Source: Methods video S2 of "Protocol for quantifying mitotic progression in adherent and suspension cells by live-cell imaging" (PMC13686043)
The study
The author presents a live-imaging protocol for following mitosis in single hTERT-immortalized BJ human fibroblasts, either attached to fibronectin or deprived of anchorage, using a live-cell DNA dye instead of cell shape as the readout.

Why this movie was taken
It is the example for the suspension condition. Cells were synchronized by a double thymidine block, released for 5 h, trypsinized, and placed on poly-L-lysine, which holds them in place while minimizing integrin-mediated adhesion. SPY-DNA was added 1 h after plating, 1 h before imaging, and left in the medium. Left panel: phase contrast. Middle: SPY-DNA fluorescence (green), which labels DNA and is used to report chromatin compaction. Right: three-dimensional surface plot of the SPY-DNA channel, where height is fluorescence intensity; the display range is set to remove background. Single optical planes, 20x objective, one frame every 15 min for about 24 h; the printed clock is h:mm:ss. Scale bar 50 µm.

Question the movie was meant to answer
In cells held without normal anchorage, does the SPY-DNA signal of individual cells change over time, when, and for how long?

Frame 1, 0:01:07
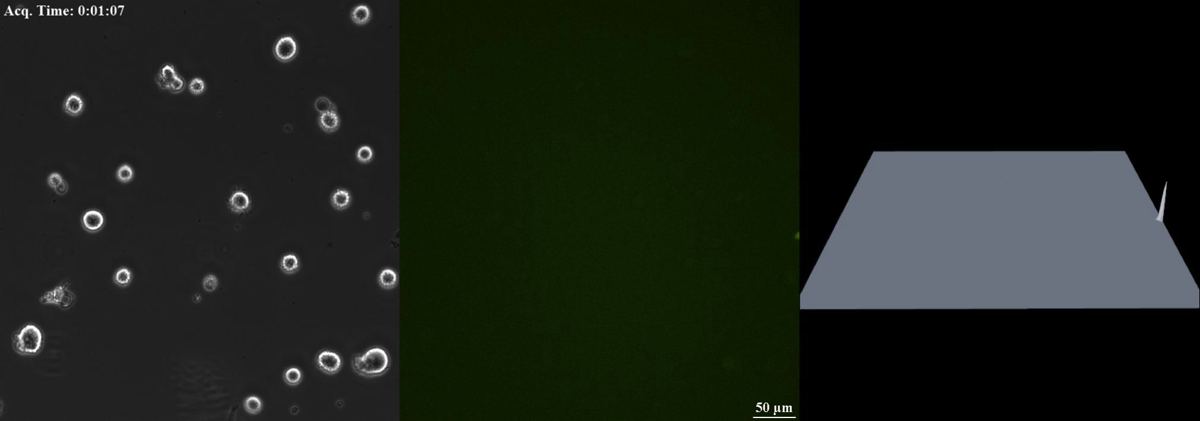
These are hTERT-immortalized human fibroblasts, cells that normally spread through integrins, whose signalling supports cortical tension, growth and cell-cycle progression. Thymidine starves DNA synthesis of balanced nucleotides and holds cells near the G1/S boundary. About 7 h after release, most of these cells should be in late S or G2, approaching mitosis. Poly-L-lysine now holds them by charge with little integrin engagement, so the experiment asks whether unanchored cells still enter mitosis and how long they stay there. Because every detached cell is round, mitotic rounding tells us nothing. SPY-DNA instead should brighten as chromosomes condense and dim as they decondense, although dying cells with shrunken, condensed nuclei can also brighten.

At present the cells are rounded and mostly single, with phase-bright rims and no spread lamellae, as expected without adhesion. Several have ragged or blebbed edges, and a few irregular clusters and a pale, granular body are probably damaged or dead cells from detachment. SPY-DNA is near background in almost all cells, consistent with uncondensed interphase chromatin, though one hour of dye loading may also be incomplete. The only peak lies at the field edge, without a clearly matching whole cell, so it could be mitotic or dying chromatin.

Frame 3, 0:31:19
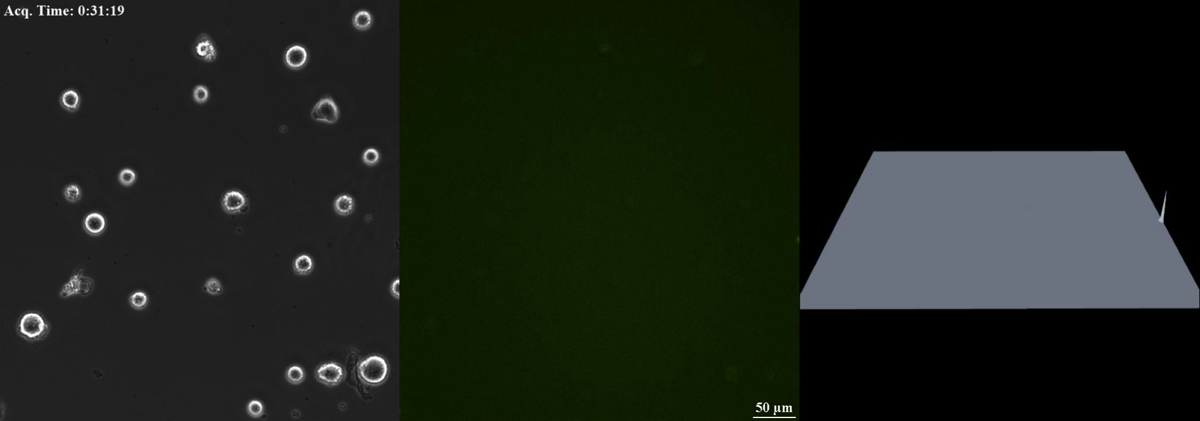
Over these 30 minutes the unanchored fibroblasts remodel their surfaces, but none shows a clear chromatin-condensation event. Two large cells lose their broad bulges and become rounder, and the cell beside a pale, ghost-like sphere becomes elongated, then roughly triangular. The ragged cluster near the top also pulls into a more compact, still blebbed body. Probably the actomyosin cortex is contracting and pushing out or retracting blebs, as is common in recently detached cells. Thin, phase-dark sheets beside a central cell and between two large neighbours could be brief attempts to spread, or membrane debris.

Some cells shift by tens of micrometres while others barely move, so poly-L-lysine restrains them unevenly, without full spreading.

SPY-DNA becomes faintly visible in the ragged upper cell and a smooth, round neighbour, but neither rises into a distinct peak. Continued dye uptake is the simplest explanation; early condensation is possible. The isolated edge peak persists, slightly lower, and remains unassigned.

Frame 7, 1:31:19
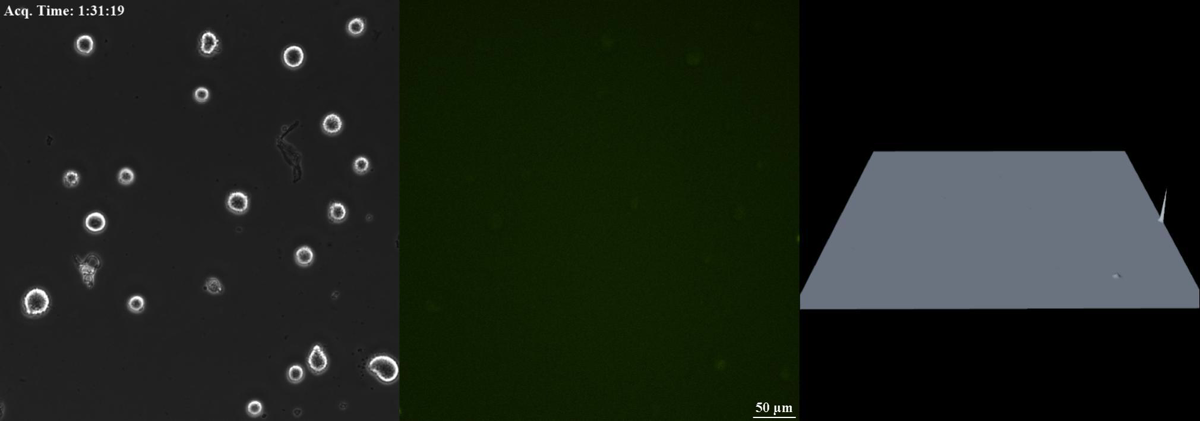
Over this hour one cell starts to separate from the rest: the ragged cell near the lower right, now teardrop-shaped, raises its SPY-DNA signal gradually until it forms a tiny peak in the surface plot. Its chromatin may be beginning to condense toward mitosis, but a dying nucleus or faster dye loading would look similar at this height. Several other cells show fainter signal, which fits slow dye uptake by interphase nuclei.

Cortical remodelling continues without spreading. The large cell at the left puts out blebs at different sites and largely retracts them, and a central cell blebs and rounds up within about 15 minutes, probably through cycles of cortical detachment and actomyosin repair. The large cell at the lower right deforms into a crescent.

The sheet beside the large cells drifts far across the field, so it was loose debris, not attempted spreading. The edge peak remains after the cell nearest it leaves view, making that cell an unlikely source; its persistence cannot distinguish mitotic arrest from dead chromatin.

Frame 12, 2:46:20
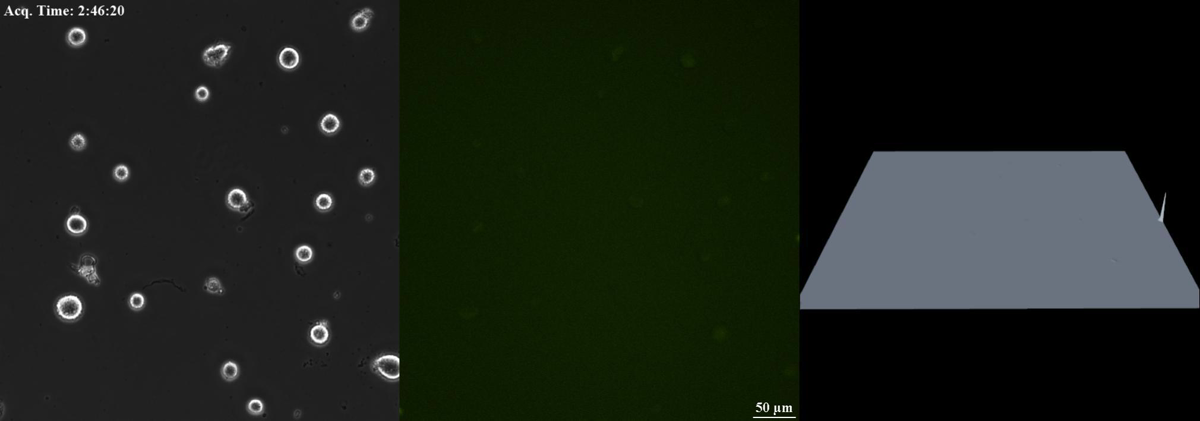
No cell completes a recognisable mitosis here, and the best candidate changes little. The teardrop-shaped cell near the lower right raises its SPY-DNA signal slightly by 1:46, then dims by only about a fifth over the next hour, while blebbing and re-rounding as a single cell. Its surface-plot peak nearly disappears because the signal slips below the display cut-off, so this is not evidence that its chromatin loosened. With so small a change and no daughters, a nucleus being squeezed or shifting in focus explains it at least as well as mitotic condensation.

The cells' cortices remain highly active. A cell on the right and a small upper cell elongate at about 2:16 and re-round within 15 minutes, while the upper ragged cell alternates between elongated and compact forms. These reversals suggest living cells with actomyosin contractility; bleb-driven squeezing is a guess. By 2:46 the ragged cell has a granular bulge, either a large bleb or early damage. The big left cell smooths and drifts without spreading.

The edge peak stays nearly constant, now favouring static debris or dead chromatin over a progressing mitosis.

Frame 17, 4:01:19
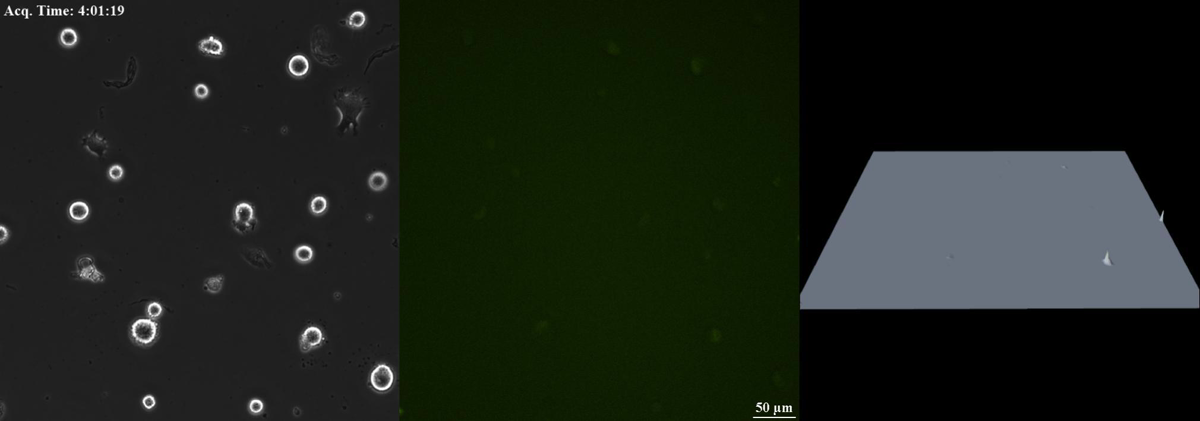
The fibroblasts can still build adhesive, protrusive edges on poly-L-lysine, but do not hold them. The large cell on the left elongates into two lobes at 3:16 and flattens into a broad sheet by 3:31. It pulls into concave edges and spikes at 3:46, then is round and ruffled by 4:01. Its cortex probably overpowered weak attachments, perhaps to matrix it secreted or residual integrin contacts. By 4:01 a large cell at the upper right and a small left-hand cell have also flattened, so suspension here means reduced adhesion, not none.

A cell near the right edge does something different. Ragged at 3:16, it is a smooth, slightly larger sphere from 3:46, and its DNA signal sharpens by about two-thirds within 15 minutes while the total stays in its earlier range. That suggests compaction rather than dye uptake, though a nucleus turning edge-on would look similar. The signal lies in a dim part of the field and makes no peak in the surface plot.

The teardrop-shaped cell's signal crosses the display cut-off at 3:01 and grows modestly over the hour, with no division. The re-rounded cell and a round upper neighbour are just detectable; rounding thickens and refocuses a nucleus, so this is not yet evidence of condensation. The edge peak has shrunk, weakening the static-debris reading.

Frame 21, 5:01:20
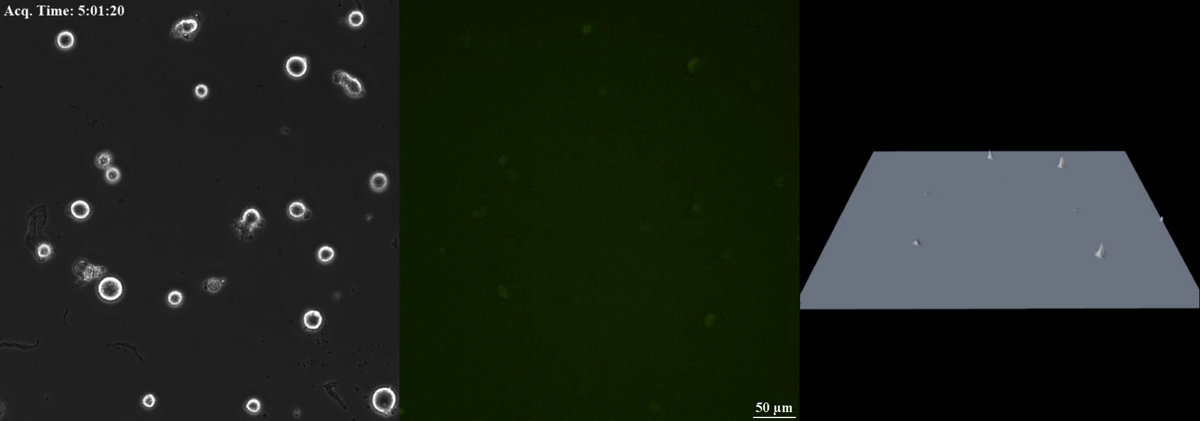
One fibroblast now looks mitotic, while the others again give up the attachments they made. The cell near the right edge stays a still, smooth sphere while its DNA holds a bar that turns between frames from 4:16 to 4:46, as a metaphase plate seen edge-on would. At 5:01 the bar opens into two masses about 6 µm apart, which fits early anaphase. The signal is faint and below the surface plot's cut-off, and a squeezed interphase nucleus can also look like a bar, so mitosis is probable, not certain.

The flattened upper-right cell becomes spiky at 4:16, contracts by 4:31 and is a blebbing, elongated body by 4:46. The small left-hand cell holds a star shape until 4:46 and is round by 5:01. A cell at the left edge spreads and re-rounds within about 30 minutes. Weak, patchy adhesions probably yield to cortical contraction.

Four cells form peaks: the former teardrop, the large left cell, the ragged upper cell and its round neighbour. The ragged cell shows two separate DNA spots at 4:16, so it probably has two nuclei or is two joined cells. Its neighbour's signal rises and falls as it deforms, so geometry or focus remains likely. The former teardrop has rounded up, and its peak has lasted about two hours without daughters: prolonged mitosis, dying chromatin or a bright interphase nucleus all remain possible.

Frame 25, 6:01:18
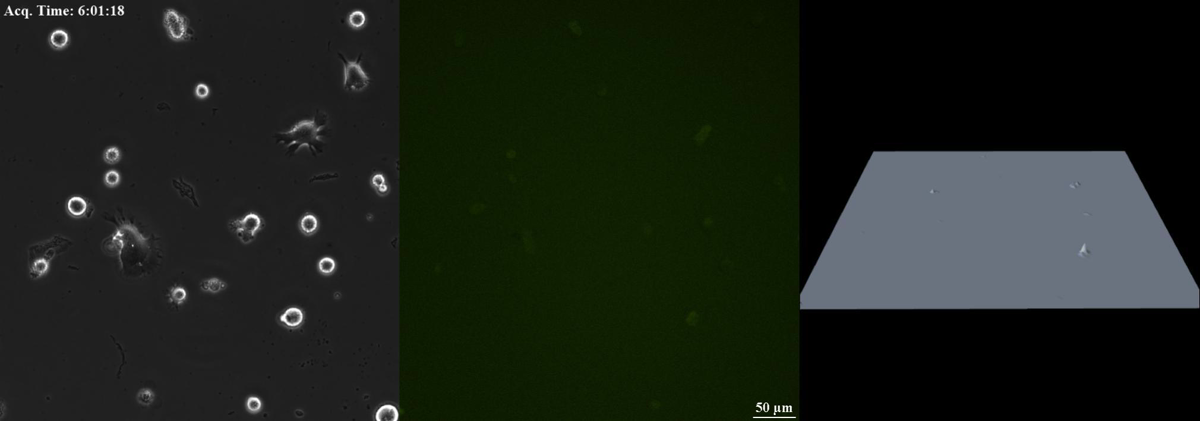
The probable mitotic cell at the right edge segregates its DNA and furrows, but its halves do not separate. Between 5:01 and 5:16 one sphere about 22 µm wide becomes two lobes about 17 µm wide, together holding nearly the same volume, each with a DNA mass; the masses are about 11 µm apart by 5:31. This comes about 90 minutes after its signal sharpened at 3:46. The lobes stay joined, and by 6:01 one is smaller. In other work, detached BJ fibroblasts also segregate chromosomes and furrow, yet remain bi-lobed [PMC6702736]. The faint signal leaves a bleb that received part of the nucleus possible.

The large left cell sends lobes around the granular body beside it by 5:31, then flattens over it by 5:46 and stays flat, losing its peak. It is probably starting to engulf a dead cell.

The round upper cell tests the effect of shape: its signal falls as it spreads at 5:16 and 5:31, rises as it partly re-rounds at 5:46, then falls again, as an interphase nucleus thinning and thickening would. The former teardrop's peak drops, then partly recovers, while the cell carries a bleb and stays single.

Near the bottom left, a cell abruptly loses its bright rim and turns granular by 5:16, probably through membrane rupture, without an obvious SPY-DNA peak. The long-lived edge peak also disappears, so it was not permanent debris.

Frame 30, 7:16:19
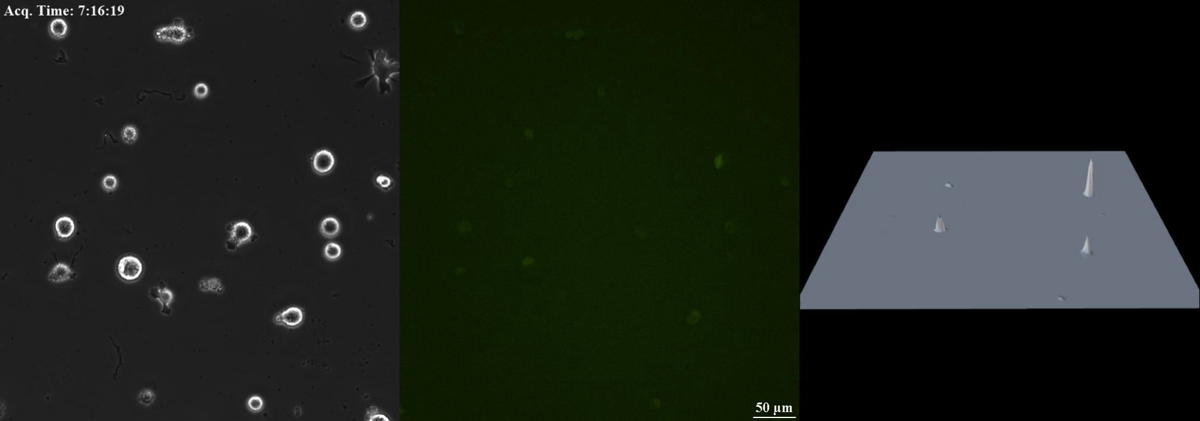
The large left fibroblast comes away with the granular body it had spread over, so it has probably engulfed a dead cell. By 6:16 it detaches with a pale sphere attached; by 6:31 nothing granular remains where that body had sat since the start, and by 7:16 the rounded cell carries a phase-bright granule. Fibroblasts are known to clear dead cells as non-professional phagocytes [PMC5712531]; without a membrane marker, surface sticking is not excluded.

The right-edge cell's two lobes stay joined but unequal, with most DNA in the larger one, and by 7:16 they lie within one outline around a single compact DNA signal. That fits a furrow that regressed, leaving two nuclei together, more than a completed division; retraction of a large bleb would look similar.

The upper-right cell contracts at 6:16 and its SPY-DNA peak climbs through 6:31. It flattens at 6:46 and the peak nearly vanishes, then rounds again by 7:01 and it returns, which argues for nuclear thickness and focus. But between 7:01 and 7:16 the cell stays round while its signal grows and narrows into a compact streak. Condensing chromatin, perhaps a plate seen edge-on, is possible, as is a tilted or squeezed nucleus.

The former teardrop keeps its peak without dividing.

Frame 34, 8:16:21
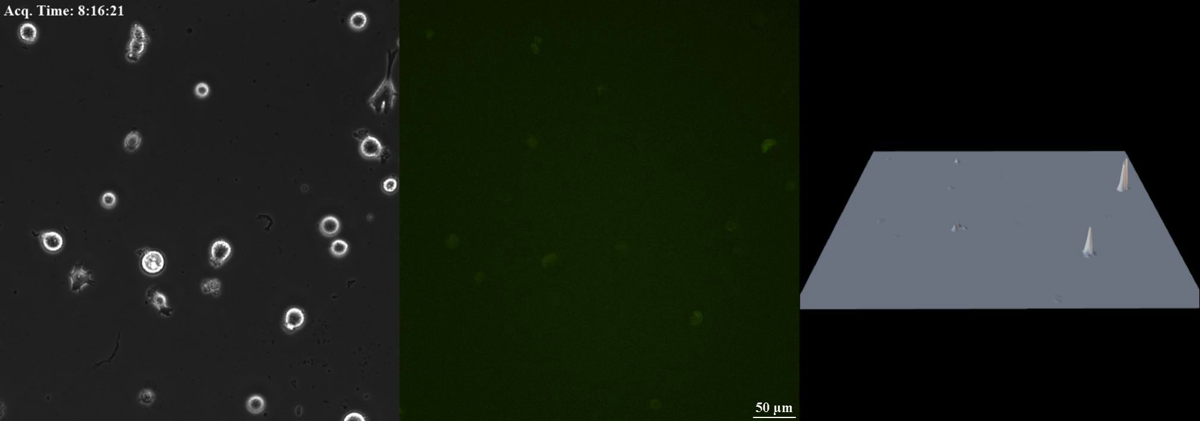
The upper-right mitotic candidate fails the shape test again. It keeps a tall SPY-DNA peak while it elongates through 7:46, flattens into a spiky star at 8:01 as the signal drops by about a third, then rounds by 8:16 and regains it, still single. Condensed chromosomes would be unlikely to loosen and recompact within 30 minutes as the cell spreads and contracts, so the streak at 7:16 was more likely an interphase nucleus squeezed or turned on edge.

Shape does not explain everything: the large left cell loses most of its peak while round, so nuclear movement or focus may contribute. Its phase-bright inclusions grow from one granule at 7:46 to several filling the body by 8:16. As it had carried off the granular body, these are probably the engulfed remains being broken up; newly formed vacuoles are possible. A small cell above it forms a brief peak at 7:46, then turns pale and granular by 8:16, from either flattening or damage.

The right-edge cell is one sphere by 8:01, with no second body beside it. The former teardrop retracts its bleb and keeps its peak, now about five hours without daughters. At the upper-right edge, a spread cell extends a long process, showing more sustained adhesion.

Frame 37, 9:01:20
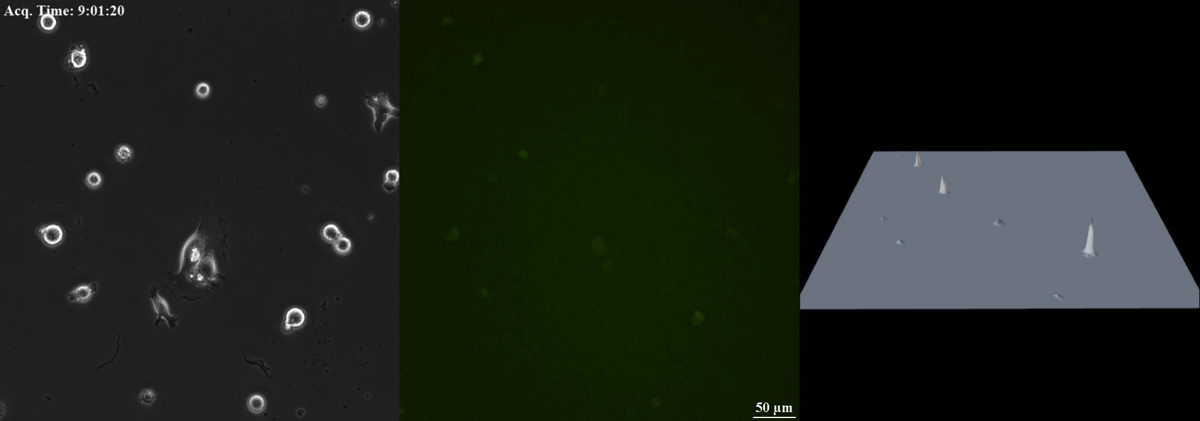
The fibroblasts re-engage the surface, and a second dead body is taken up. The central cell pushes blebs onto the long-standing pale, granular body at 8:31; by 8:46 that body is reduced to fragments beside it, and by 9:01 phase-bright granules lie in or against the spread central cell. The large left cell, already carrying similar granules, flattens within 15 minutes into a very thin sheet, then polarises into a curved fan by 9:01, when the central cell spreads against it. Each keeps its own nucleus, one brighter than the other. Such rapid, organised spreading argues that granule-laden cells are healthy, so engulfed debris is the likeliest reading.

The small cell above spreads spikes at 8:31 and 8:46, then rounds at 9:01 and forms a sharp peak. Its earlier pallor was therefore flattening, not lethal damage. The ragged upper cell passes through a lobed shape, compacts and gains a peak too; both rises are too new to exclude condensation.

The upper-right cell's peak falls as it spreads, then vanishes, but one of two neighbouring spread cells has left view. Two right-hand cells now touch, yet were already separate, so they are not new daughters. The former teardrop stays bright and single after six hours, making normal mitosis very unlikely.

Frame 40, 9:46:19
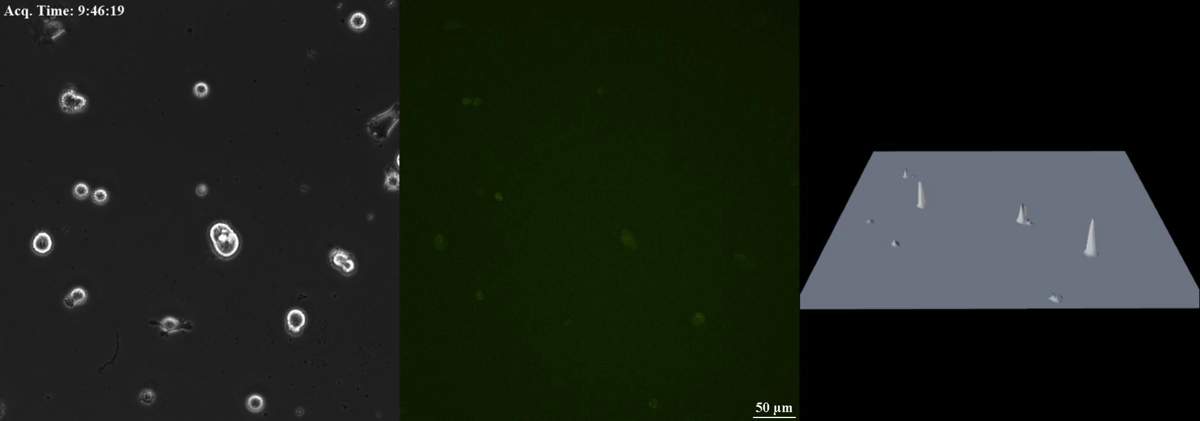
The fibroblasts pull themselves back into compact bodies, and some that touch now draw together. The fan and the central cell contract together by 9:31 and become one large, smooth oval by 9:46, with the phase-bright bodies inside. It holds two DNA signals, one bright and one faint, which are the nuclei of the two cells seen apart until 9:01. Strong cell-cell adhesion that compacts the pair, engulfment or fusion would all fit; no membrane marker decides between them.

The two right-hand cells do the same: they form a dumbbell at 9:16, stretch at 9:31 and pack into an irregular compact body by 9:46. This is the reverse of cytokinesis.

The small cell above keeps a sharp, compact peak from 9:01 to 9:46 while staying round, so condensation remains possible, as do a shrunken nucleus or bright interphase staining. It drifts beside an already separate cell; they are not daughters.

The ragged upper cell is two-lobed at 9:46 with two DNA spots. It already had two at 4:16, so these are two existing nuclei, or those of two joined cells, rather than segregating chromosomes.

The former teardrop is unchanged: bright and single.

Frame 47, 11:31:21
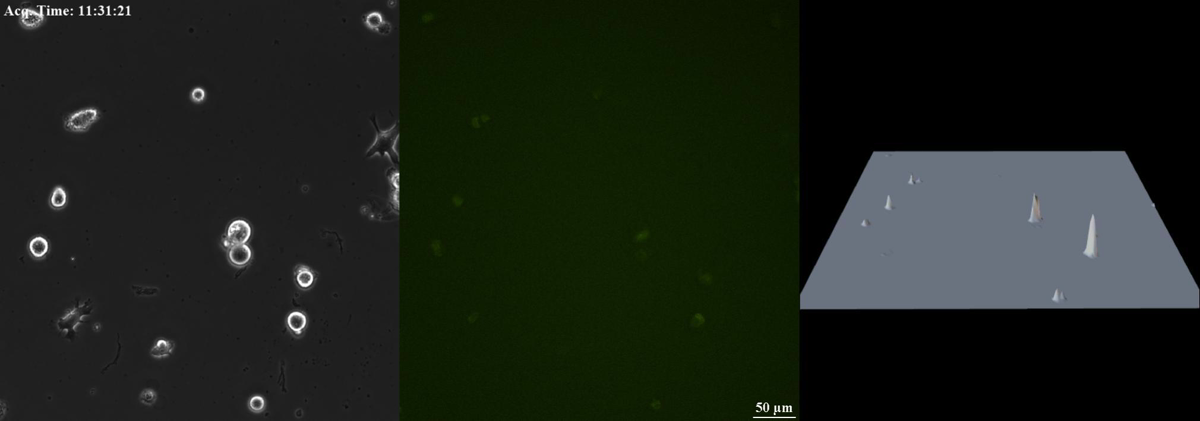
Several touching fibroblasts now stay together, and three bodies show how differently they join. The large oval resolves into two rounded lobes as its waist tightens over roughly 90 minutes, each lobe holding one nucleus: a bright one beside most of the phase-bright material and a faint one in its partner. These are the two cells seen apart before 9:01, so this is partial unpacking, not cytokinesis.

The small pair does the reverse. They touch at 10:01, one spreads, and by 11:31 a single ovoid about 23 µm across stands there, the size expected if two 19 µm cells had combined their volumes, so neither drifted off. The sharp DNA signal persists, dimming by about a quarter while its cell spreads; a persistent signal without daughters argues against mitosis.

The right-hand pair is one rounded body by 10:31, with two DNA spots visible at 11:01 and 11:16. Fusion, one cell entering another, or tight compaction remain possible. Entosis, in which one cell enters another, is typically triggered by loss of matrix adhesion in epithelial cells [PMC5505699].

The ragged upper cell rejoins its lobes by 10:01 yet still shows two DNA spots. At the right edge, a tall peak appears at 10:46 as a rounded cell moves into view and goes by 11:31 as it is cut off or spreads, so it times the cell's visibility, not a mitosis.

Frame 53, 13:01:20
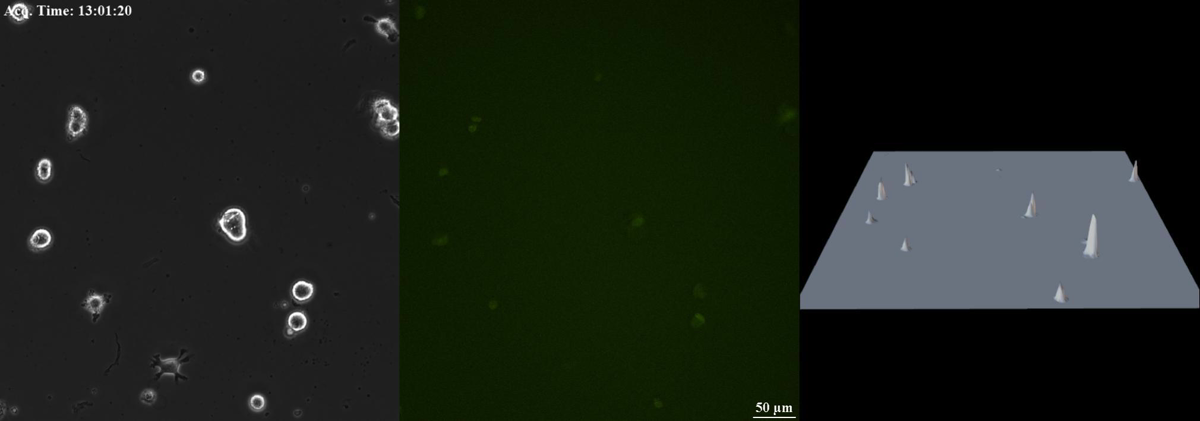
The large two-lobed body closes its cleft and becomes one outline, so the two cells have joined more completely than before. The narrow waist holds until about 12:16, opens by 12:31 and is nearly gone by 13:01, leaving one pear-shaped body with phase-bright material inside. Both nuclei, one bright and one faint, are present on either side of the waist while it lasts and draw close as it opens. The body's size, equivalent to a sphere about 36 µm wide, matches the combined volume of the two cells as they were at 8:00, so neither lobe was lost. Fusion or one cell enclosing the other would fit, as would very tight compaction. Failed cytokinesis does not, because two separate cells came together here.

At the right edge, the spread cell narrows and contracts against its rounded neighbour, and by 12:31 the two form one compact mass cut by the edge of view. A tall SPY-DNA peak accompanies this from 12:01 and shortens by 13:01, when a lobed cluster stands about 70 µm away. Rounding and movement into view explain the rise; the lobes cannot be called daughters.

Two lower-left cells round up and respread within about 90 minutes, showing that adhesion is still reversible. The former teardrop remains bright and undivided after ten hours.

